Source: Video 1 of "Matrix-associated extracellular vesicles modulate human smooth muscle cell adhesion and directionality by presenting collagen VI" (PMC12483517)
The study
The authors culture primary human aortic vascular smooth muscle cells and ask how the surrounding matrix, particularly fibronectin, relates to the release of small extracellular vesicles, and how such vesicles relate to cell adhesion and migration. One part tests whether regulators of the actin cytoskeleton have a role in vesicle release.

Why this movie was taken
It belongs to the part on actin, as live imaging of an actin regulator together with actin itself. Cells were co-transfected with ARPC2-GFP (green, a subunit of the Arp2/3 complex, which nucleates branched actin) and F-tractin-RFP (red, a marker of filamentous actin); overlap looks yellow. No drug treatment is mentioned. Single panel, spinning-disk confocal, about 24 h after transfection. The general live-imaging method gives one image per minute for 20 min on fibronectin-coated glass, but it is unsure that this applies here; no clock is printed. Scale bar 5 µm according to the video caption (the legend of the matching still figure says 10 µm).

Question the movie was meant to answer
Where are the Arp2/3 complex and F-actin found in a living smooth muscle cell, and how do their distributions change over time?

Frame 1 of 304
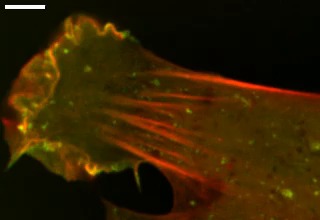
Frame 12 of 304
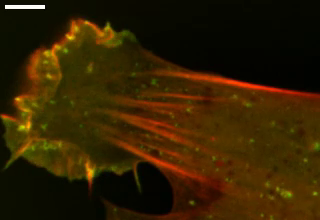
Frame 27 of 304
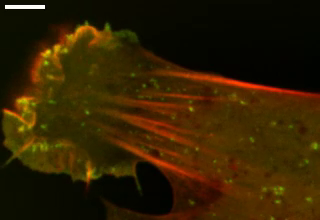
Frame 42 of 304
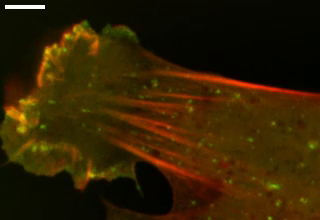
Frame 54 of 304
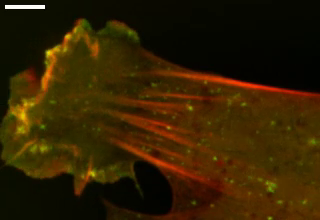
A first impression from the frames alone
One ARPC2 streak stays at the same place all movie, lengthens along the cell axis, then splits. Seen: a small ARPC2 spot with little F-tractin sits at nearly the same position from frame 1 to 301 while the rim ahead is built and dismantled repeatedly. It lengthens into a rod of roughly 1-1.5 µm (5 µm bar) around 181-241, pointing roughly along the stress-fibre direction, then weakens and resolves into two dots by 301. Known: vinculin and FAK can associate with Arp2/3 at adhesions. Inference: immobility, elongation and orientation resemble a maturing matrix adhesion more than an endosome, so ARPC2 could mark two kinds of puncta. A tethered tubular endosome also fits.

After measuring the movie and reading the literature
A fixed Arp2/3 rod lengthens, ends as two dots
In the one artery muscle cell filmed, one small patch of the branched-actin builder Arp2/3 stays almost in place through the whole movie while the cell edge ahead of it comes and goes, lengthens, and ends as two dots; without a marker the movie cannot tell whether it is a grip on the surface or an internal compartment.

The identity of this structure cannot be tested here. No movie pairs ARPC2 with an adhesion, clathrin or endosome marker, there is no depth information, and none of the three other movies shows ARPC2. What follows concerns one streak in one cell.

The observation itself is real. The movie holds 82 distinct images, not 304. In all 82 a small ARPC2 patch is present a few micrometres behind the rim, while the rim advances and retracts. Stage drift is at most 0.2 px. An automatic tracker followed the patch for 69 images; the other 27 lamella tracks lasted 32 at most, and 15 of them shifted 2 px or more toward the cell body. It is not alone in persisting: a spot near the upper rim also lasted all 82 images, and other puncta near the rim and in the body were followed for 52-66.

Its length rises from about 0.7-0.9 µm to 1.4-1.5 µm at frame 240, at nearly constant width, and the last frames show two dots 0.9 µm apart. It lies at about 11 degrees, near the fibres level with it at 5-8. Growth is in both directions, mainly rimward. Whether it divides, or was always two sites of which one faded, is below the resolution. Its red/green contrast is that of ordinary puncta, so 'little F-tractin' does not set it apart.

The patch is brighter when the rim is retracted (rho 0.77, 0.63 detrended; 0 of 28 control boxes reached it), but the other persistent spot gave -0.40. With one object and one or two cycles this is a lead, and no cause is shown.

Near-immobility and alignment favour a site fixed to the substrate, about 55% for adhesion or clathrin plaque together. Rimward growth, lack of a visible attached stress fibre, and ordinary red/green ratio count against a classical focal adhesion. A tethered endosome stays at about 30%. Published Arp2/3 puncta did not reliably match vinculin or paxillin, and endosomal ARP3 sits as a point at the bud neck.

The paper describes lamellipodial Arp2/3 and spots moving through the cytoplasm; the stationary rod is neither described nor marked in Figure 2-figure supplement 1. The nearest known work links Arp2/3 to vinculin and to clathrin plaques. What is left as new is the time course of one stationary rod. Imaging ARPC2 with paxillin, clathrin and VPS35 in TIRF would decide.

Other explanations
1) Tethered tubular endosome with Arp2/3 domains, about 30%. For: Arp2/3 on endosomes is well established; red/green ratio like other puncta; some body puncta also last 52 images or more; two dots could be two domains or fission. Against: 15 of 27 other lamella tracks moved bodyward and none lasted beyond 32 images; in PMC9274145 ARP3 is a small punctum at the bud neck. Missing test: endosome marker.
2) Two neighbouring sites, one fading and one brightening, so that lengthening and splitting are partly unresolved overlap. This is a description compatible with any identity, about 35%. For: two maxima are hinted from distinct image 58 and the brightness shifts from inner to outer end. Missing test: higher resolution.
3) Podosome, fold or ruffle foot, about 8%. Against: podosome cores are F-actin rich; folds move with the rim. Missing test: depth.
4) GFP aggregate or debris, about 5%. Against: brightness and length change with time.
5) Drift, repeated frames, focus or display artefact, under 2%: drift at most 0.2 px, focus score unrelated to streak brightness (rho 0.01), repeats removed.

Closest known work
Nearest: PMC11568829 (opened): vinculin binds Arp2/3, and it cites vinculin-Arp2/3 hybrid complexes purified from chicken smooth muscle. Same: Arp2/3 linked to an adhesion protein. Different: no long-lived growing Arp2/3 rod in the passages read.
PMC5511353 (opened): clathrin plaques contact the substrate, contain integrin β5, N-WASP and cortactin, and are controlled through Arp2/3. Different: no ARPC2 rod that grows and divides in the passages read.
PMC3206032 (opened): Arp2/3-dependent ventral actin waves followed by integrin adhesion; transient and moving.
PMC9274145 (opened): ARP3 punctum at the endosome bud neck.
PMC2639383 (opened): Arp2/3 puncta in filopodia, not reliably colocalised with vinculin or paxillin; counts against assuming adhesion.
PMC4072770 (abstract only): Arp2/3 inhibition lowers nascent adhesion assembly.
Left as new: only the time course of one stationary ARPC2 rod, and its relation to rim position.

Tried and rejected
Rejected as explanations: stage drift, repeated frames, focus, loss and replacement during the dim phase. Rejected as claims: that the streak is notably poor in F-tractin; that it is the only persistent spot; a steady red/green difference between its two ends, which varied over time. Discarded: a body-spot total in a check, dominated by its clipping floor. Not measured: a row of short rods near the lower rim early on, possibly similar but mixed with the ruffle.

